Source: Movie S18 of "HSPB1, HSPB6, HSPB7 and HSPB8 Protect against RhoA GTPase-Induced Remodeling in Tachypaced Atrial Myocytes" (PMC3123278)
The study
The authors use HL-1 cells, a line of mouse atrial myocytes, and pace them electrically at a normal (1 Hz) or fast (4 Hz, "tachypacing") rate. They overexpress human small heat shock proteins (HSPB family) and test what these do to calcium transients, the actin cytoskeleton and RhoA activity.

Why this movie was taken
It belongs to a set on whether the action of other HSPB members depends on the cells' own HSPB1. These cells received siRNA against HSPB1 (5 days), were transfected with HSPB8 one day before pacing, and were tachypaced at 4 Hz for 8 h before imaging. Green is the calcium dye Fluo-4, brighter when calcium rises. Single panel, live spinning-disc confocal, 40x objective, 37°C; the methods say recordings were made during 1 Hz stimulation. The caption gives 2 ms between images (200 frames in the file); no clock or scale bar is visible in the frames supplied.

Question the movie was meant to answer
What are the calcium transients like in tachypaced cells given HSPB1 siRNA and HSPB8?

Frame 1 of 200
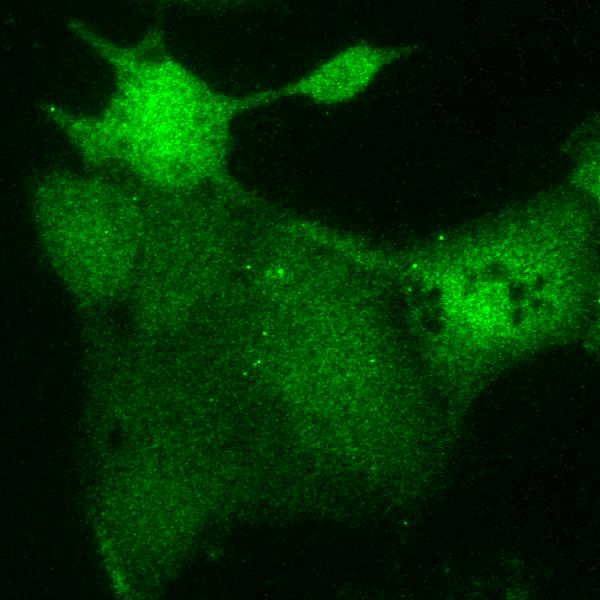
These are HL-1 atrial myocytes, spread and touching one another in a small cluster. In a healthy atrial myocyte, each paced action potential opens L-type calcium channels; the entering calcium triggers ryanodine receptors to release more from the sarcoplasmic reticulum. SERCA and the sodium-calcium exchanger then clear it, so Fluo-4 should brighten and fade with each beat. In earlier HL-1 work, hours of tachypacing shrank this transient, much as in atrial fibrillation, and some HSPBs protected against the loss. Here the cells' own HSPB1 has been targeted by siRNA, so the test is whether HSPB8 can preserve calcium release without its help.

At this moment the broad, flat cells carry a fairly low, diffuse Fluo-4 signal with no wave front or local release site. One frame cannot say whether calcium is at rest or still falling after an earlier beat. The compact cell with processes and its slender neighbour are brighter; they may hold more calcium, but thickness and dye loading could equally explain it, since Fluo-4 is not ratiometric. One cell has dark, dye-excluding holes around a brighter centre, probably vacuoles or lipid droplets beside the nucleus. The tiny puncta lie outside as well as inside the cells, so they are probably detector noise rather than calcium sparks.

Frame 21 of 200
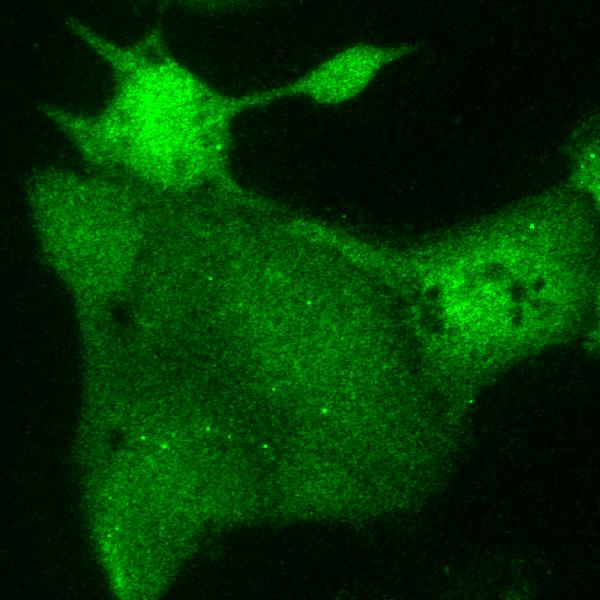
The flat myocytes are now at about the height of a calcium transient. Fluo-4 stays at its resting level through frame 17, begins to rise in the lower cell at frame 18, and by frame 21 has more than doubled there. The upper-left and vacuolated cells follow one or two frames behind, with no resolvable front crossing any cell. Such close onset in touching cells fits an action potential triggering release at many sites, rather than a slowly diffusing calcium wave. The pacing pulse and gap-junction coupling could both synchronise it; the small lag could be conduction or simply slower release in those cells.

The thin cytoplasm gains most, so the brighter oval in the central cell, perhaps its nucleus, stands out less; in ventricular myocytes calcium reaches the nucleus late, through its pores (PMC6373492). The vacuolated cell joins in, its outer cytoplasm brightening by about half, whereas the compact cell gains only a few percent. Release can therefore still be triggered after tachypacing, and in the thin cytoplasm it is not small.

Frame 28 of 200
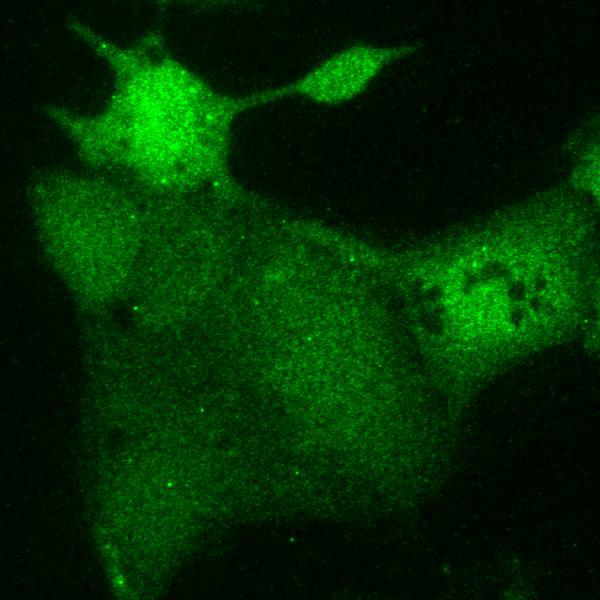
The flat myocytes are now clearing the calcium they released. Fluo-4 is highest around frames 19-22, then falls gradually through frame 28, most clearly in the thin cytoplasm of the lower and central cells. SERCA returning calcium to the sarcoplasmic reticulum and the sodium-calcium exchanger extruding it probably drive this fall. Bleaching is a poor explanation, because the fall follows a rise. The vacuolated cell's outer cytoplasm fades as well, while the compact cell mainly shows a brightness flicker that recurs about every four frames in all cells and is probably uneven illumination.

The oval in the central cell keeps more signal as the cytoplasm fades and stands out again. It both rose less and is falling more slowly than the thin cytoplasm. A nucleus would do this, since its calcium must largely leave through pores to be pumped away, though a thick cell body with poorer access to the membrane could also.

The lower cell's signal peaked at more than twice its resting level. At 2 ms per frame this decay would take about 14 ms, implausibly fast for an atrial myocyte, so the true interval is probably longer.

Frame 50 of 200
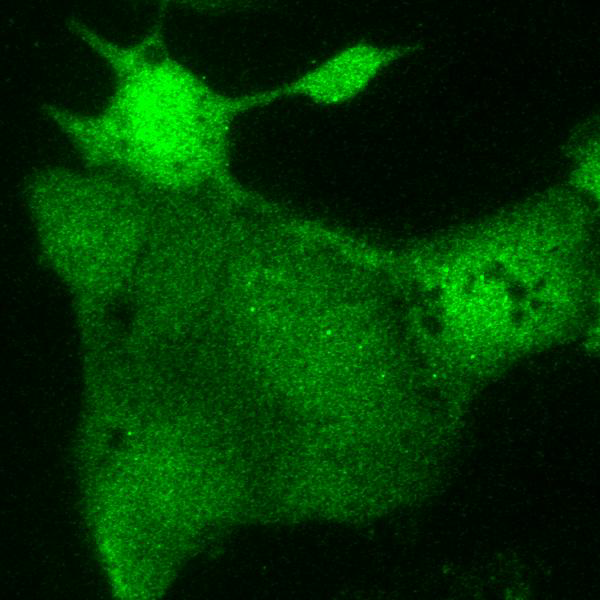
The flat myocytes have finished clearing the first calcium load and fired again, so release is repeating. Fluo-4 in their thin cytoplasm keeps fading to a low level by about frames 39-46, begins to rise at frame 48 and is at its peak by frame 50, most clearly in the lower cell and the lower margin of the central one. This fast rise and slow fall fit triggered ryanodine-receptor release followed by slower removal; no front is visible. The sarcoplasmic reticulum evidently regained enough calcium to release again. The vacuolated cell's outer cytoplasm rises with the flat cells, by about half; the compact cell gains only a few percent.

The two onsets are 30 frames apart. If each follows a 1 Hz stimulus, one frame lasts about 33 ms, making the earlier decay physiologically reasonable.

The central oval is much broader than the bright centre of the vacuolated cell, so it may be a thick cell body around or over the nucleus rather than the nucleus alone.

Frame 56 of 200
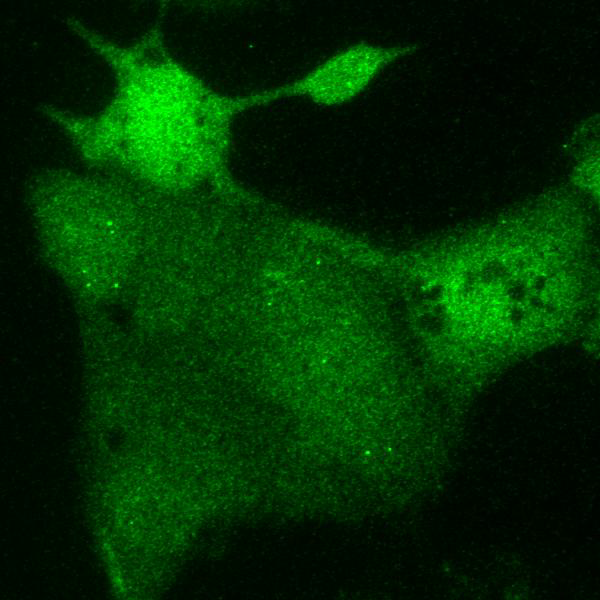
The flat myocytes are clearing their second calcium load, much as they did the first. Fluo-4 stays high through about frame 51, then declines in small steps until frame 56, most clearly in the lower cell and the thin cytoplasm between it and the central cell. These regions dim together without a retreating front, which fits SERCA and the sodium-calcium exchanger removing calcium throughout the cytoplasm. If pacing is 1 Hz, this partial fall takes about 0.2 s. The similar course of two beats suggests that release and removal remain coordinated, but without a control the size of the change cannot show whether HSPB8 preserved the transient.

The compact cell dims mainly because of the four-frame flicker shared by all cells, so its dimming here cannot be read as calcium clearance. Its dark spots and its neighbour's vacuoles keep their places and sharpness as calcium falls, so no relaxation movement can be seen in these cells.

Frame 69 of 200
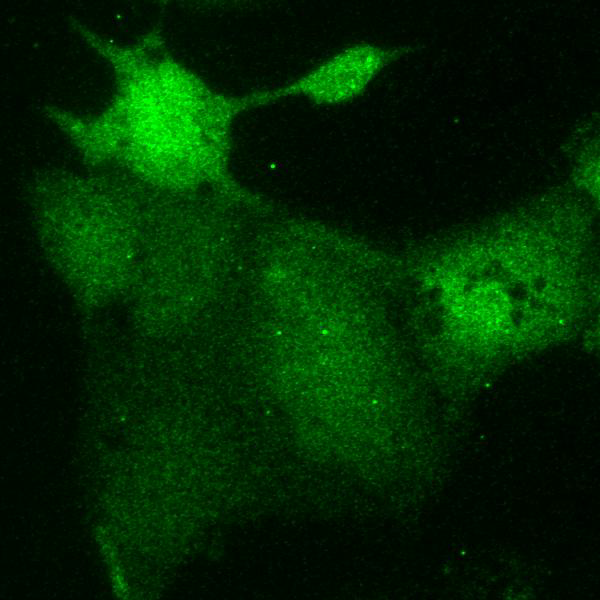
The flat myocytes have almost finished clearing their second calcium load, and no third release has started. Fluo-4 in the lower cell and the thin cytoplasm around the central oval falls gradually to a low level by about frames 67-69. That is some 19 frames past the peak, or roughly 0.6 s if pacing is 1 Hz, and similar to the first beat. Slow, even removal by SERCA and the sodium-calcium exchanger remains the likeliest cause. No wave or lasting local release appears during this decline, so the ryanodine receptors show no obvious leak between beats, although single sparks could be lost in the noise.

The central oval again keeps more signal as its surroundings dim, and it fades more slowly than they do. That repeat suits a region that calcium leaves late, such as a nucleus or the inside of a thick cell body, as well as a higher baseline.

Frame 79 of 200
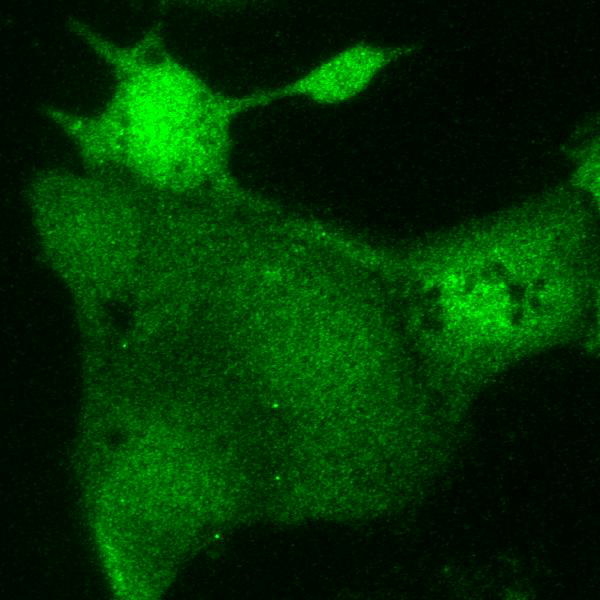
The flat myocytes have fired a third time after a quiet diastole. Fluo-4 stays low from frame 69 through about frame 77, starts up in the lower cell at frame 78 and jumps by frame 79 in the lower, upper-left and central cells, and their thin margins stand out again. If pacing is 1 Hz, the rise takes no more than about 70 ms. Such a fast, shared onset without a front again fits action potentials opening L-type channels and triggering ryanodine receptors throughout each cell.

The three releases are spaced almost equally, 30 frames apart, with no missed or extra beat. This regularity suggests one release per stimulus, although HL-1 cells can also beat spontaneously. The sarcoplasmic reticulum is therefore refilling enough for each beat, and the lower cell again reaches about twice its resting signal, but without a control the size cannot be credited to HSPB8.

The central oval gains little while the surrounding cytoplasm brightens, which weakens the idea that it is simply thicker, fully responsive cytoplasm; a nucleus, or a separate, weakly responding overlying cell, is possible.

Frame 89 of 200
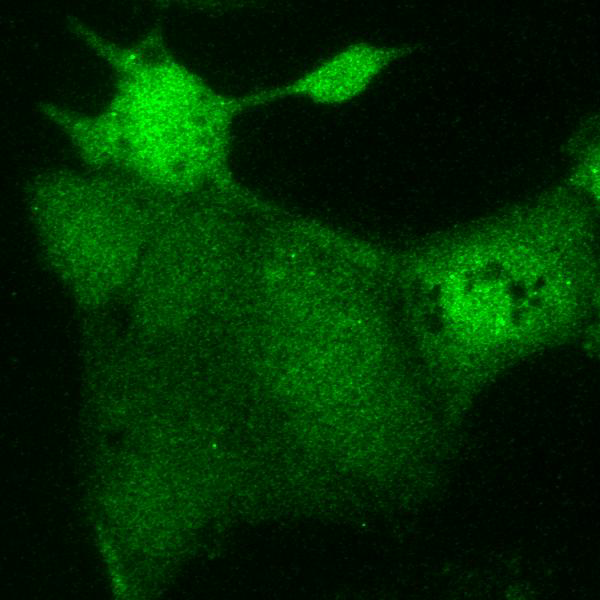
The flat myocytes are now clearing their third calcium load. Fluo-4 stays near its peak from frame 79 to about frame 82, then falls in the lower cell and the thin cytoplasm next to the central oval, and is clearly lower by frame 89. Assuming 1 Hz pacing, this partial clearance takes about 0.25 s. The cytoplasm dims broadly rather than behind a retreating front, as expected if SERCA and the sodium-calcium exchanger work throughout each cell. A third similar rise and fall, to about twice the resting signal in the lower cell, shows that release and removal keep pace at this rate.

Clearance is not equal everywhere: the upper-left cell and the central oval keep much of their signal and stand out more as their neighbours fade. Both have a smaller relative swing, about a fifth to a third above rest, and also fall more slowly; one dye without calibration cannot say how much of this is calcium and how much is dye. The vacuolated cell's outer cytoplasm rises and fades with the flat cells, whereas the compact cell's swing of a few percent is buried in the flicker.

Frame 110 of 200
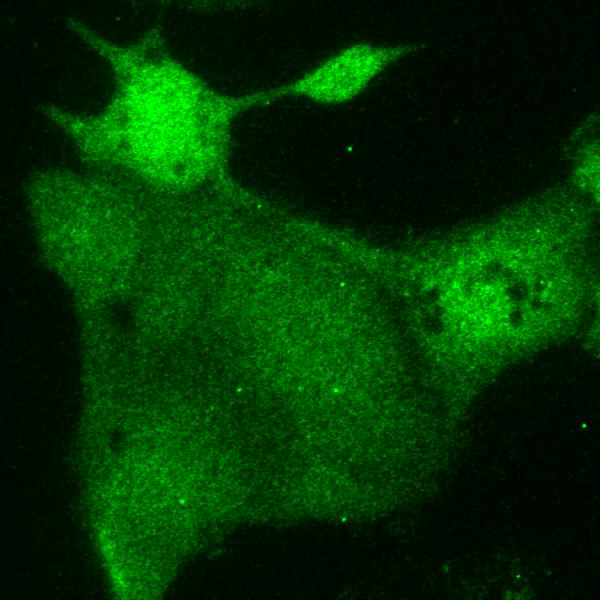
The flat myocytes have emptied their third calcium load, rested and fired a fourth time. Fluo-4 in the lower cell and the thin cytoplasm beside the central oval falls until about frames 96-99, stays low through frame 107, then climbs from frame 108 to 110, most strongly in the lower cell and along the central cell's lower margin. The shared, front-free rise again fits action potentials triggering ryanodine receptors throughout the cytoplasm, probably after SERCA refilled the store during the pause.

This release comes 30 frames after the third, so the rhythm holds over four beats. The lower cell reaches almost the same level each time, so strong and weak beats do not alternate, as they might if refilling or ryanodine-receptor recovery were failing. That shows stable cycling at this slower rate, not how much calcium release tachypacing cost or HSPB8 saved.

The central oval stays bright through the quiet phase but fades slowly, by about a tenth between frames 90 and 107. A higher resting signal and slower clearance therefore both seem to set it apart from the thin cytoplasm.

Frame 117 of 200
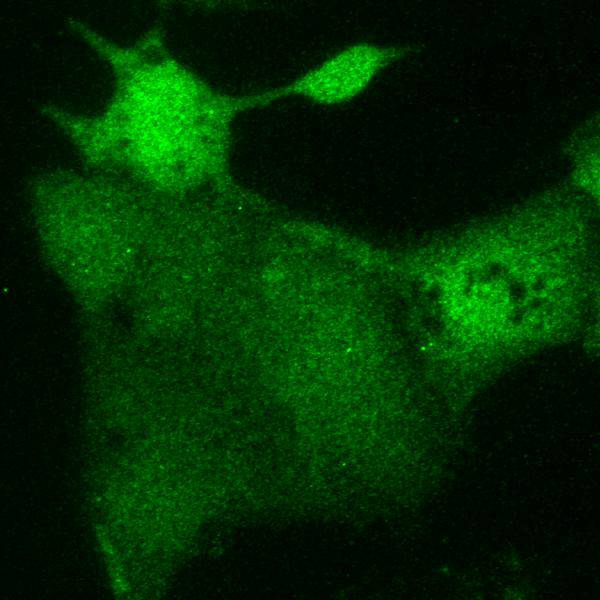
The flat myocytes are clearing their fourth calcium load, and none has released again. Fluo-4 in the lower cell stays near its peak through frame 111, then fades in small steps to frame 117, as does the thin cytoplasm between it and the central oval. If pacing is 1 Hz, this partial clearance takes about 0.2 s, much like earlier beats. SERCA probably does most of it, with the sodium-calcium exchanger exporting the rest; a similar fall each beat gives no sign that removal is tiring, though tachypacing could have slowed it equally in all beats.

The vacuolated cell, touching the central one, is clearing calcium too. Its outer cytoplasm rose by about half with this beat and is now falling, a little behind the lower cell, while its bright centre by the vacuoles changes much less. So this cell is excited with its neighbours, but its swing is smaller than theirs. HSPB8 is not visible here and transfection rarely reaches every cell, so these differences cannot be assigned to HSPB8.

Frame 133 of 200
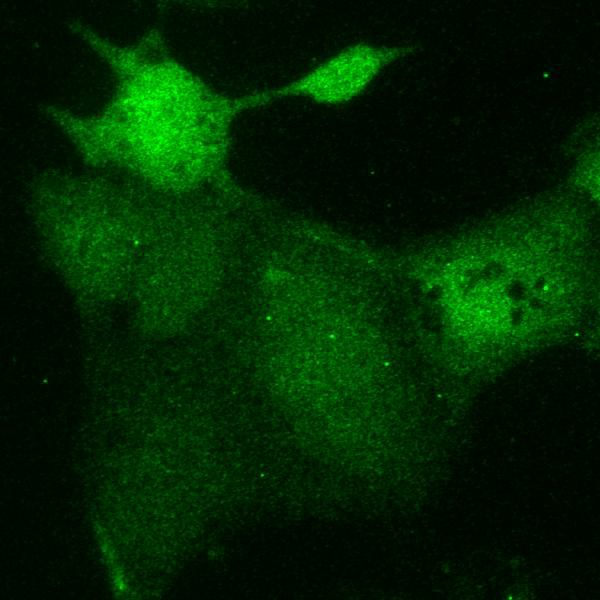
The flat myocytes have finished clearing their fourth calcium load and are resting in diastole. Fluo-4 in the lower cell and the thin cytoplasm around the central oval keeps fading until about frames 125-128, then stays low through frame 133 with no early release. If pacing is 1 Hz, clearance takes roughly 0.5-0.6 s, as in earlier beats, leaving a pause in which SERCA can finish refilling the store and ryanodine receptors can recover. The low, quiet baseline gives no sign of calcium building up from beat to beat or of spontaneous waves in these cells, though sparks would be lost in the noise.

As the cytoplasm empties, a second rounded body stands out beside the upper-left cell, much as the central oval does. Both change less than their surroundings, so they are probably nuclei or thicker cell bodies with a smaller calcium swing; without a nuclear marker, these cannot be told apart. The vacuolated cell's cytoplasm has returned to rest with the flat cells. The slender cell behaves differently: its signal has crept up by about a fifth since the start without the cell moving, perhaps slow calcium loading, though a gradual change in thickness is possible.

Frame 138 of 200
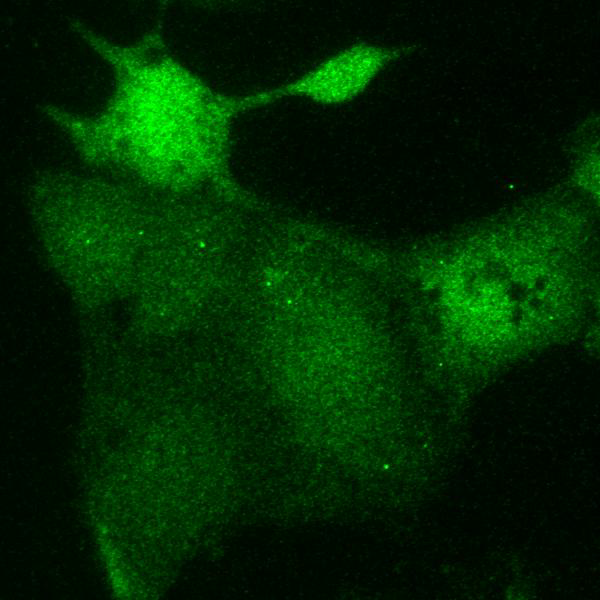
The flat myocytes are starting a fifth calcium release. Fluo-4 in the lower cell stays at its diastolic level through frame 137, then makes a modest gain at frame 138, while most of the surrounding cytoplasm has hardly changed. The same small first step in the lower cell came before each earlier rise. No front crosses the cells, as before, which fits L-type calcium entry triggering the first ryanodine-receptor release there.

The timing supports this reading: 30 frames have passed since the fourth onset, matching the earlier intervals. A store reloaded by SERCA during diastole is probably being tapped again. The lower cell leads on every beat so far, so it may lie nearest the source of excitation or simply release faster than its neighbours. The frame probably caught the upstroke part-way, and its peak cannot yet be judged. The vacuolated and compact cells have not yet risen.

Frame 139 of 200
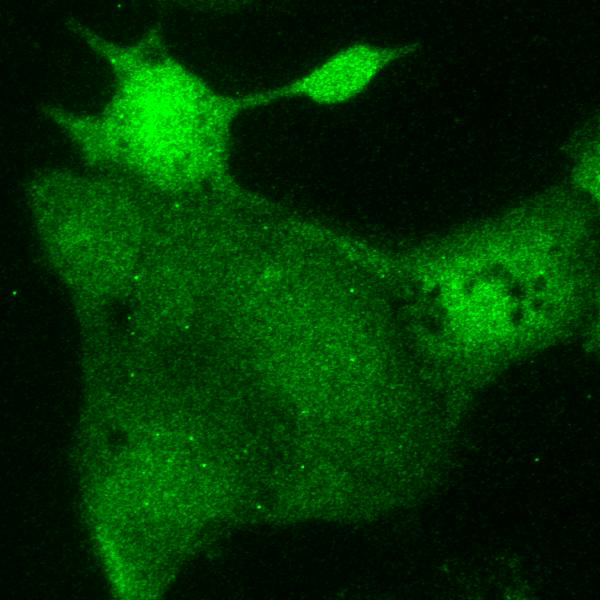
The flat myocytes have now clearly released their fifth calcium load. Between frames 138 and 139, Fluo-4 jumps in the lower cell, the upper-left cell and the thin cytoplasm around the central oval, and the central cell's lower margin emerges from the dark. If pacing is 1 Hz, most of this rise takes about 35 ms or less in the lower cell. Such a fast gain across touching cells, with no front, fits an action potential opening L-type channels and triggering ryanodine receptors at many sites together. It falls 30 frames after the fourth release, so each cycle still yields one release.

The lower cell is already close to its peak, while the upper-left cell and the vacuolated cell's outer cytoplasm are only part-way up. They may be excited slightly later, or have fewer sites where membrane channels face the store, so that calcium must spread inward. In atrial myocytes with few T-tubules, calcium does spread from the edge toward the centre (PMC8063103). The compact cell's brightening is mostly flicker.

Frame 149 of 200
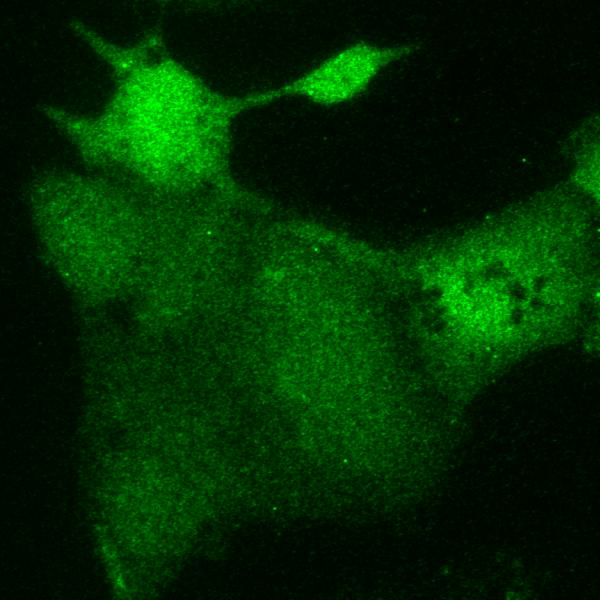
The flat myocytes are clearing their fifth calcium load. Fluo-4 stays near its peak through about frame 142, then fades in the lower cell, its thin cytoplasm and the lower margin of the central cell, and is clearly lower by frame 149. If pacing is 1 Hz, this partial clearance takes about 0.25 s, as after the third release, and again shows no retreating front. SERCA and the sodium-calcium exchanger probably remain the main routes.

Two small dye-poor spots along the left margin of the flat cells stand out near the peak and become less obvious as the surrounding cytoplasm dims. They are probably vacuoles or organelles that exclude dye, so the change seems to lie mainly in the cytosol around them. The vacuolated cell's outer cytoplasm peaks a frame or two after the lower cell and is now fading more slowly. The central oval has barely begun to fall, and the compact cell's few-percent swing is hidden by flicker.

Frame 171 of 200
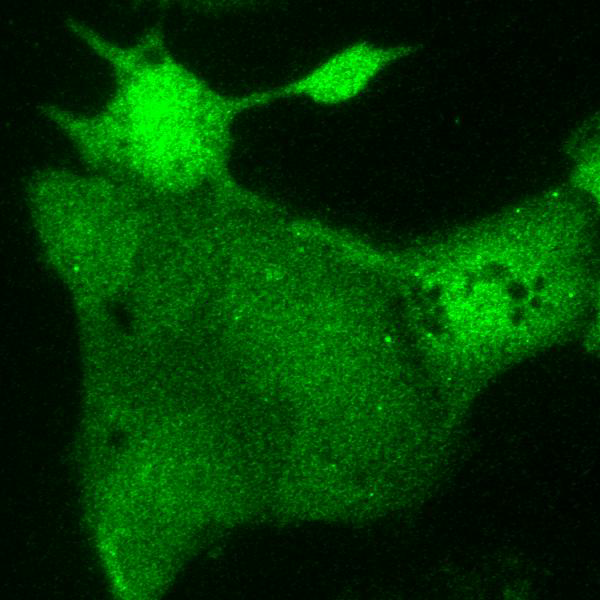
The flat myocytes have finished clearing their fifth calcium load, rested and fired a sixth time. Fluo-4 in the lower cell and the thin cytoplasm around the central oval falls to a low level by about frames 156-160 and stays there through frame 167. It then starts up at frame 168 and is near its peak by frame 171 in the lower, central and upper-left cells together. The timing fits the 30-frame rhythm, so each cycle still ends in a broad, front-free release, probably from a store that SERCA refilled during diastole. This beat looks no weaker than earlier ones, so repeated release does not seem to be draining the store.

The outer cytoplasm of the vacuolated cell rises by about half with this beat, as it has with each earlier one, so this cell carries a real transient over a high baseline. The compact cell gains only about 5%. Its high resting signal could mean poor calcium release, raised resting calcium or simply more dye.

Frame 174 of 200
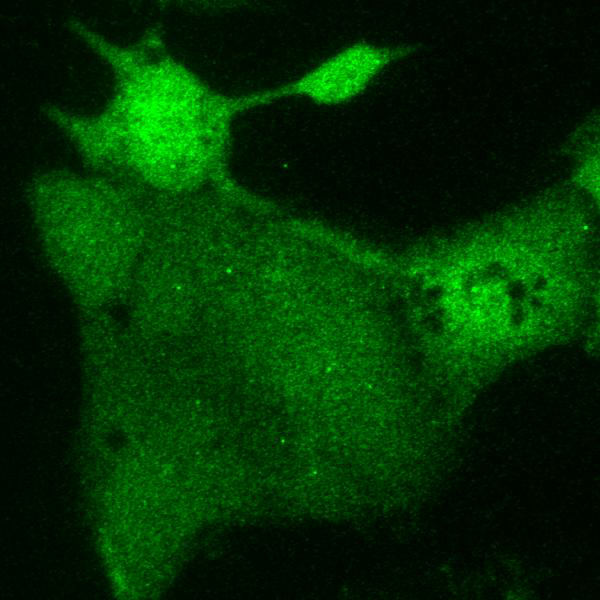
The flat myocytes have passed the peak of their sixth release and begun clearing it. Fluo-4 stays high in the lower cell and the central cell's thin cytoplasm through about frame 172, then drops over frames 173-174, while the central oval changes less and stands out again. By frame 174 the lower cell has lost about a quarter of its gain, in only about 0.1 s if pacing is 1 Hz. Once ryanodine-receptor release ends, SERCA and the sodium-calcium exchanger can outpace the supply, and the even dimming without a retreating front fits removal throughout the cytoplasm. Calcium redistributing onto slower buffers could add to this first fall.

The outer cytoplasm of the vacuolated cell starts to dim over the same frames, having brightened with the release, as expected of a cell sharing the beat. Part of the drop in every cell, and nearly all of it in the compact one, is the regular four-frame flicker.

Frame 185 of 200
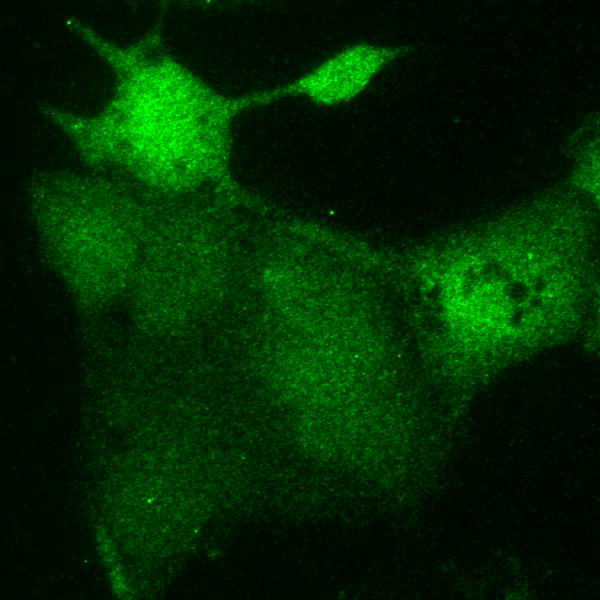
The flat myocytes have nearly finished clearing their sixth calcium load. Fluo-4 in the lower cell and the thin cytoplasm beside the central oval keeps falling from frame 174, with brief flicker at frame 179, and is low by frame 185. If pacing is 1 Hz, that is about 0.5 s after release, much as in earlier beats. The broad dimming without a front fits continued removal by SERCA and the sodium-calcium exchanger; the share returned to the store would supply the next beat. Six similar cycles give no sign that clearance slows or diastolic calcium builds up in these cells.

The central oval and the rounded body beside the upper-left cell keep more signal, so their borders reappear as the surrounding cytoplasm empties. This again suits nuclei or thicker regions with a smaller, slower calcium swing.

The compact and vacuolated cells brighten briefly at frames 179 and 183, which is the shared flicker. Beneath it the vacuolated cell's outer cytoplasm declines steadily with the flat cells.

